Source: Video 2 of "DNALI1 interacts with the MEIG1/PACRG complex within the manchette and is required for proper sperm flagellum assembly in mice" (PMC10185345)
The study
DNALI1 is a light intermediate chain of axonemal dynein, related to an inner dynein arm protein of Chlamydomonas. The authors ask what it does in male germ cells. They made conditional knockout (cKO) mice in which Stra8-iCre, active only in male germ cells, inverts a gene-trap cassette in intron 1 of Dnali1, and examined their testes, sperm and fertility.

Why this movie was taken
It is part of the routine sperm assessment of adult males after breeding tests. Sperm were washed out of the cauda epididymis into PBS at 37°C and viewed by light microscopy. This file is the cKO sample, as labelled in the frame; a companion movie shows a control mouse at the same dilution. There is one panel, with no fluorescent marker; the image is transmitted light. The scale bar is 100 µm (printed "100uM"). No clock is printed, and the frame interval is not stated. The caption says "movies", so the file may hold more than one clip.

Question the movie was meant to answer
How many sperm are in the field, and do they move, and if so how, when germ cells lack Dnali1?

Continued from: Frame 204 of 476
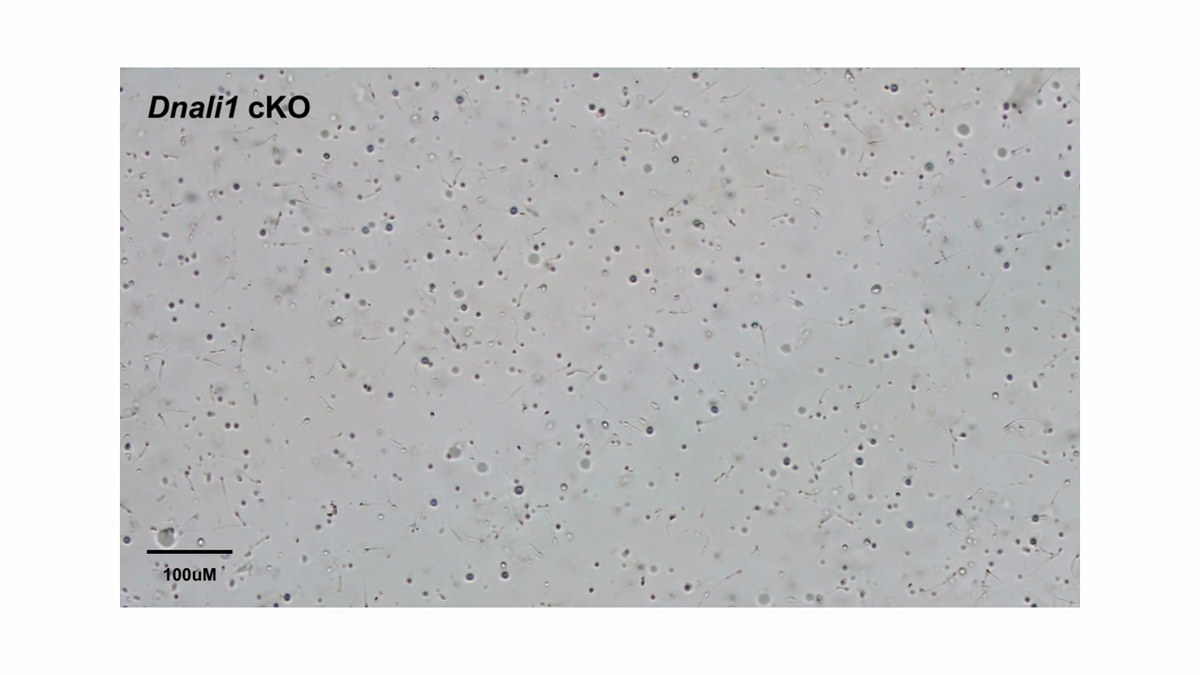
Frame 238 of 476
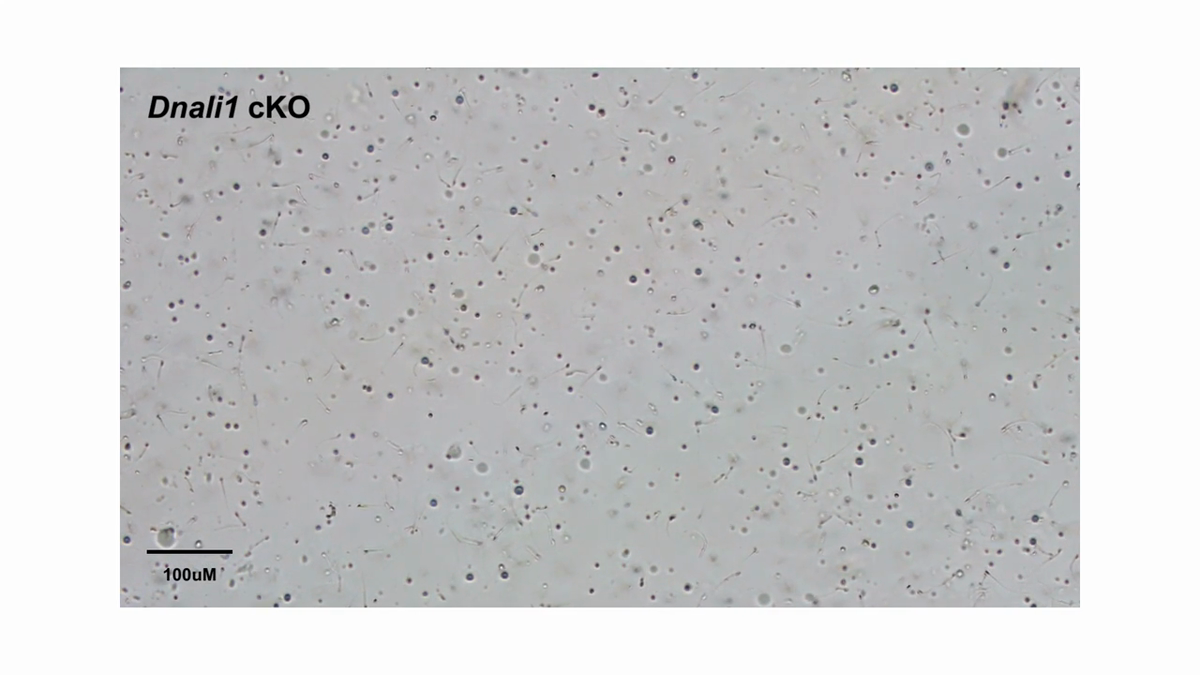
The cKO sperm are still immotile at the halfway point of the file. The hooked cell below the refractile body, the nearby long-tailed cells and the bent cell toward the lower right keep their tail shapes while drifting about 1–2 µm, and no flagellum I can follow passes a bend. I also see no sperm swim into or out of the field; cells leave their places only at the pace of the fluid, so nearly the same sperm are being sampled throughout.

The buffer deserves a caution: plain PBS usually lacks glucose and bicarbonate, and bicarbonate normally raises sperm cAMP and beat frequency (PMC4298566). Control sperm in the companion movie beat and swim vigorously, so unless its medium differed, PBS alone does not abolish motility.

Weak flow continues near the glass: the refractile body shifts about 3 µm, small dark bodies in the upper field about 1–2 µm, and the blurred upper-right clump roughly 5 µm or more, in the earlier direction.

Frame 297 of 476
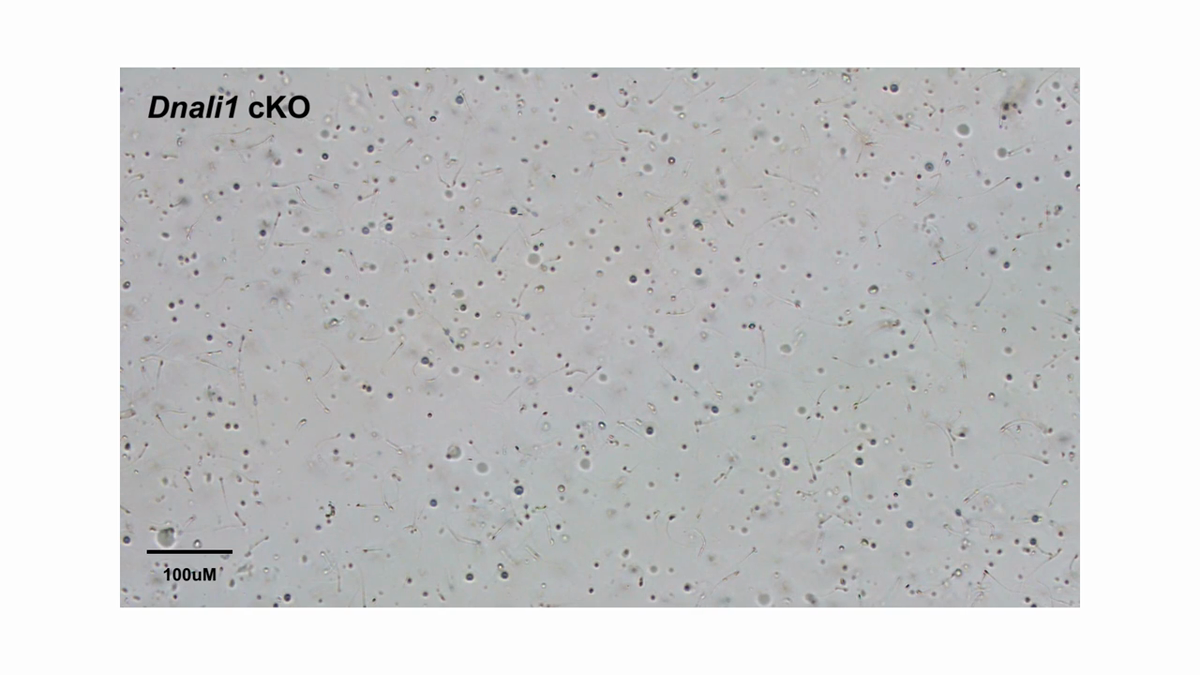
The cKO sperm drift on without a beat for only the first third of this interval, typically by less than 1 µm, and then the record of living motion ends: from about frame 260 the file holds a single still picture. Sperm, loose bodies and the blurred clump stop together, at every depth, and the background flicker falls away too, which fading flow would not do. The stillness after that point says nothing about the axonemes or the fluid.

Up to there, the evidence is consistent. Tail shapes were unchanged while their owners slid with the current, and no sperm showed movement of its own.

Fine tail segments had become clearer around several heads by the last moving frames, including the curved cell near the right edge, whose visible tail now reaches about 60 µm. Sperm settling toward the plane of focus would do this, and the further sharpening of the held picture only improves the image. It weakens my early suggestion of short flagella, since thin principal pieces were probably being missed. Dynein failure, faulty tail structure, low ATP and death all remain possible.

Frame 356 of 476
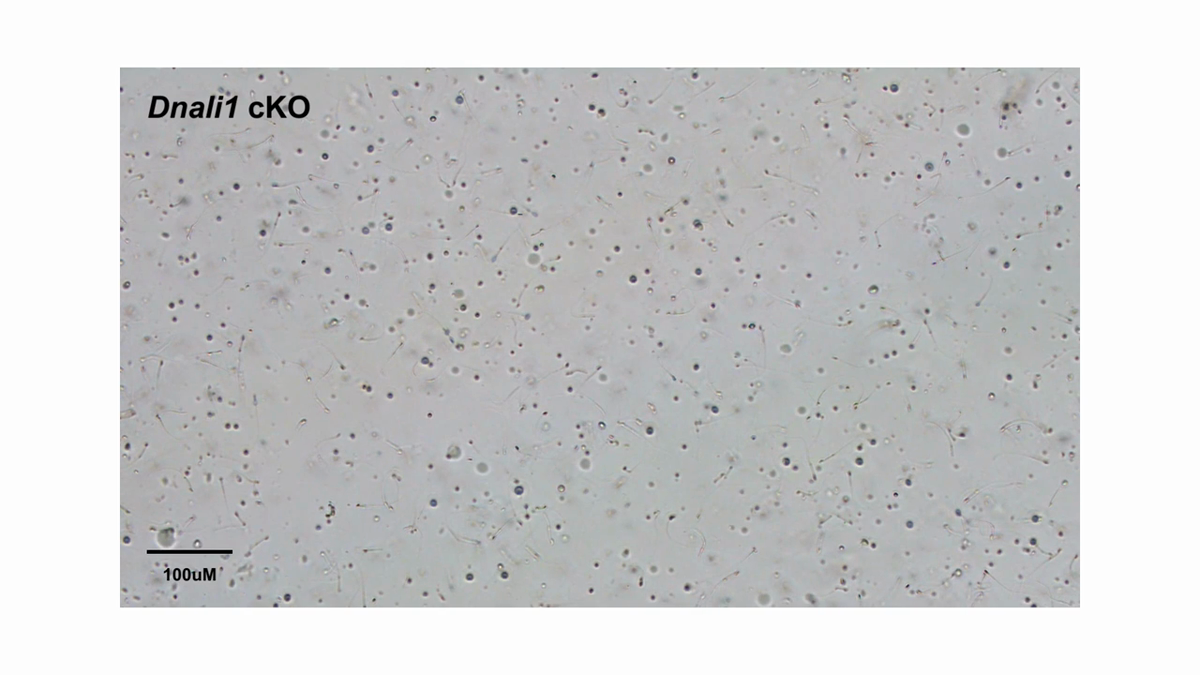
The cKO sperm cannot be assessed over this interval, because the file still holds the same still picture. The V-shaped pair in the upper left field, the long straight-tailed cells, the bent cell toward the lower right, the refractile body and the upper-right clump are all unchanged, and so is everything else in the field. No conclusion about beating, slow swimming or flow can be drawn from that.

The held view is still useful as a snapshot of form. Many cells have a recognisable head and tail, some tails run nearly straight and others are hooked, and the straight ones had been as idle as the hooked ones while the sample was still in motion. Movement was missing then, but that does not tell us whether dynein function, tail structure, ATP supply or viability has failed.

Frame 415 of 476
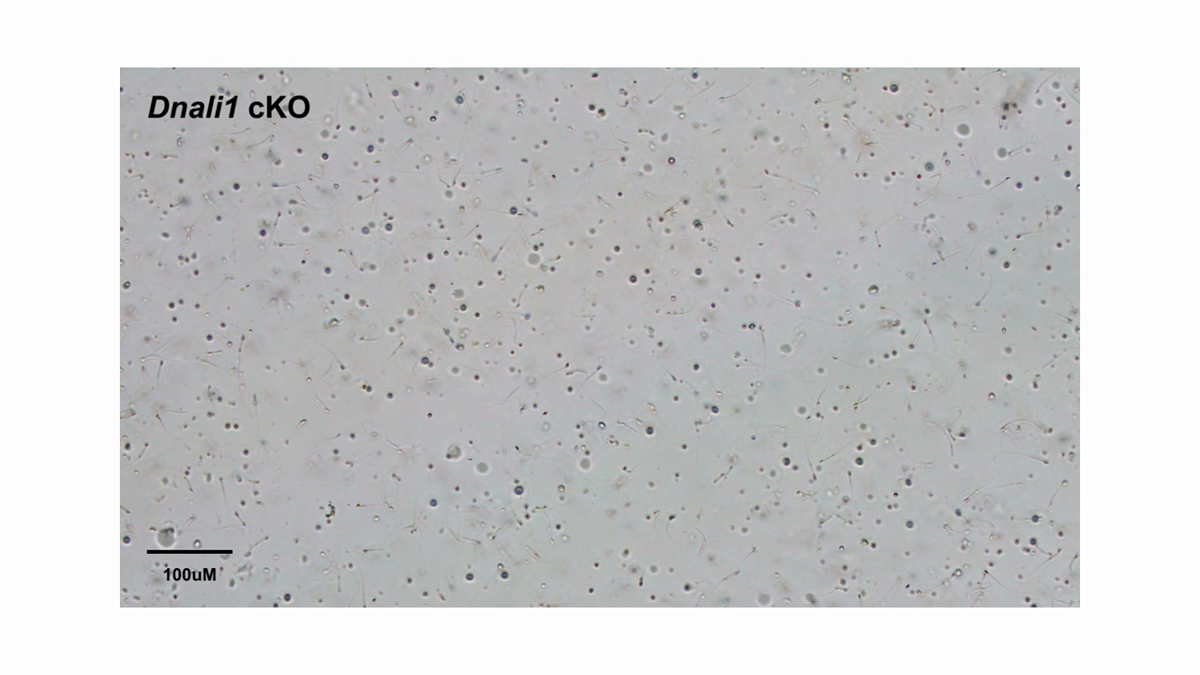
The cKO sperm show nothing new, because the picture remains held; the same sperm, loose bodies and clump appear in the same places. The evidence on motility is still that of the moving part of the file.

The completeness of the failure seen there is informative. In *Chlamydomonas* the related p28 chain belongs to inner arms a, c and d, and mutants with fewer d and g arms still swim, only more slowly (PMC7444499). If these mouse cells are alive and energised, losing DNALI1 probably does more than weaken a few inner arms. In a different *Dnali1* knockout mouse, all epididymal sperm were immotile; their flagella lacked the inner-arm heavy chains DNAH1 and DNAH7 but kept DNAH10, and the fibrous sheath was built asymmetrically (PMC9932082). Mouse sperm may therefore depend more heavily on those arms, or DNALI1 may also help build other flagellar parts in spermatids. Which applies here is a guess: the movie shows neither the axoneme nor cell viability, and low ATP or death could produce the same stillness.

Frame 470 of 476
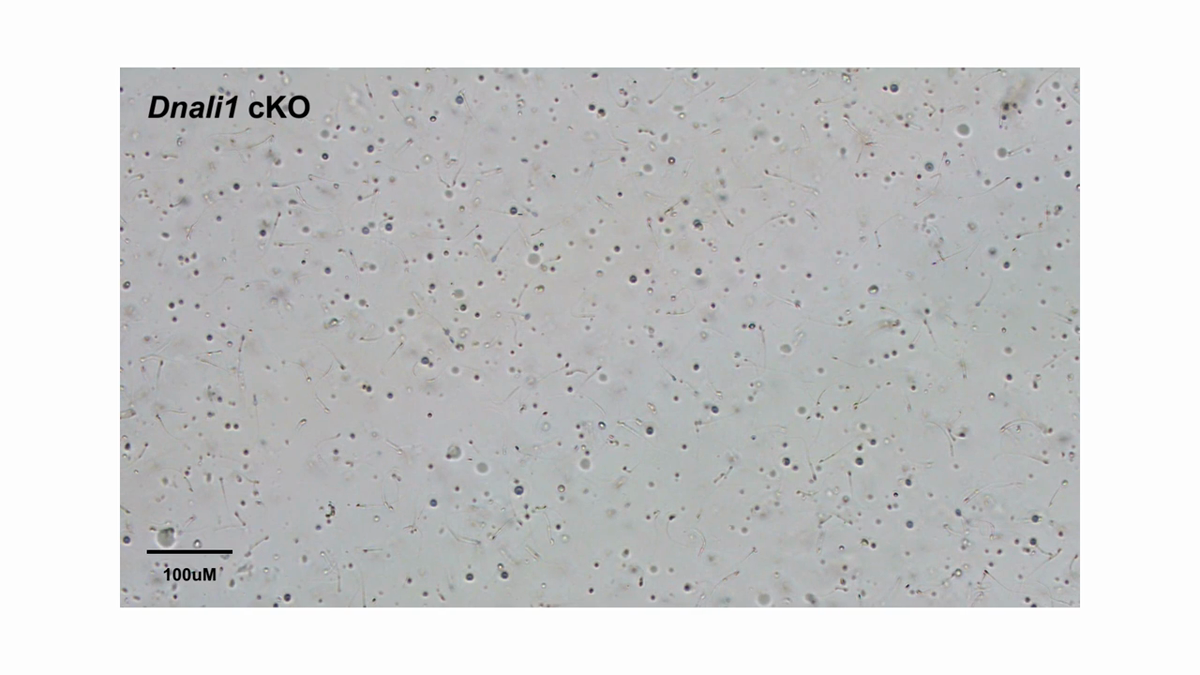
The cKO sperm end the file in the same held picture, so their last observable behaviour is passive drift without a flagellar beat, near frame 259.

The absence of even a motile minority during the moving part adds a point about the knockout. Stra8-iCre acts in germ cells before meiosis, so germ cells that escaped recombination would normally leave clones of normal sperm. None is evident among the dozens of recognisable sperm, which fits efficient deletion, although a dead or ATP-depleted sample would look the same.

So sperm are formed and stored in this male but show no detectable swimming or beating. Beside the control movie the field also looks sparse, with several times fewer recognisable sperm at what is stated to be the same dilution; one field from each male suggests a reduced number but does not measure it. Viability tests and electron microscopy of the axoneme would separate idle dynein from misbuilt tails or dead cells.

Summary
Mouse sperm swim when ATP-driven dynein arms slide the axoneme's doublet microtubules, sending bends along the flagellum. In this cKO male, germ cells formed sperm with heads and tails, and these reached the cauda epididymis, but they showed no detectable beat. Through the moving part of the file, frames 1 to about 259, recognisable cells kept straight, hooked or folded tails, and no bend travelled along any flagellum I could follow.

The sperm did move, but only as cargo. Twenty-eight of 29 tracked sperm slid the same way whatever direction their heads pointed, typically about 20 µm in total, alongside a refractile round body that drifted more than 30 µm. Drift slowed gradually, from about 0.2 to below 0.1 µm per frame. Many dark round bodies stayed within a few micrometres and were probably settled or stuck. From about frame 260 the file holds one still picture, so the stillness to the end carries no biological information. The frame interval is unstated, so these times cannot be converted to seconds.

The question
The movie answers the motility part clearly at this magnification: dozens of sperm are recognisable, and none visibly swims or beats. In frames 1–259 most sperm were free enough to be carried by weak flow, so sticking to the glass does not explain their idle flagella. In the companion control movie, many sperm beat and swim vigorously once its own opening still picture ends. Tiny or rare twitches could be missed.

The number is answered in part. Sperm are present but sparse: about 30 elongated, sperm-like objects are detected in a cKO frame against about 160–185 in a control frame, at a stated equal dilution. Faint tails, focus and single fields make this a rough comparison, pointing to a reduction without measuring it. The cause is not answered: dynein failure, misbuilt tails, low ATP or death could all produce this stillness. In a different *Dnali1* knockout mouse, all epididymal sperm were immotile, with the inner-arm chains DNAH1 and DNAH7 missing and an asymmetric fibrous sheath (PMC9932082), which makes a flagellar fault plausible here.

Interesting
1. Round bodies are as conspicuous as sperm in every frame, and small ones look far rarer in the control. They could be prematurely shed germ cells, residual bodies or droplets, implying faulty spermiogenesis, or blood cells from dissection. I am sure they are abundant, but not of their identity. DNA, acrosome and blood-cell staining, with testis and epididymis histology, would identify them.

2. Many tails are fixed in hooked or folded shapes, which stay the same as the cells drift, for example the hooked cell below the refractile body in frames 1–258. This could reflect faulty tail assembly, or damage during storage or in PBS. I am fairly confident of the shapes, but not of their origin. Comparing testicular, caput and cauda sperm, with electron microscopy, would show when the bends arise.

3. No motile minority is visible, and straighter tails are as still as bent ones. Gross bending alone therefore may not explain the failure; an internal axonemal or energy defect is plausible, with moderate confidence. Viability and ATP assays, then reactivating demembranated sperm with ATP, would test whether the axoneme itself can beat.

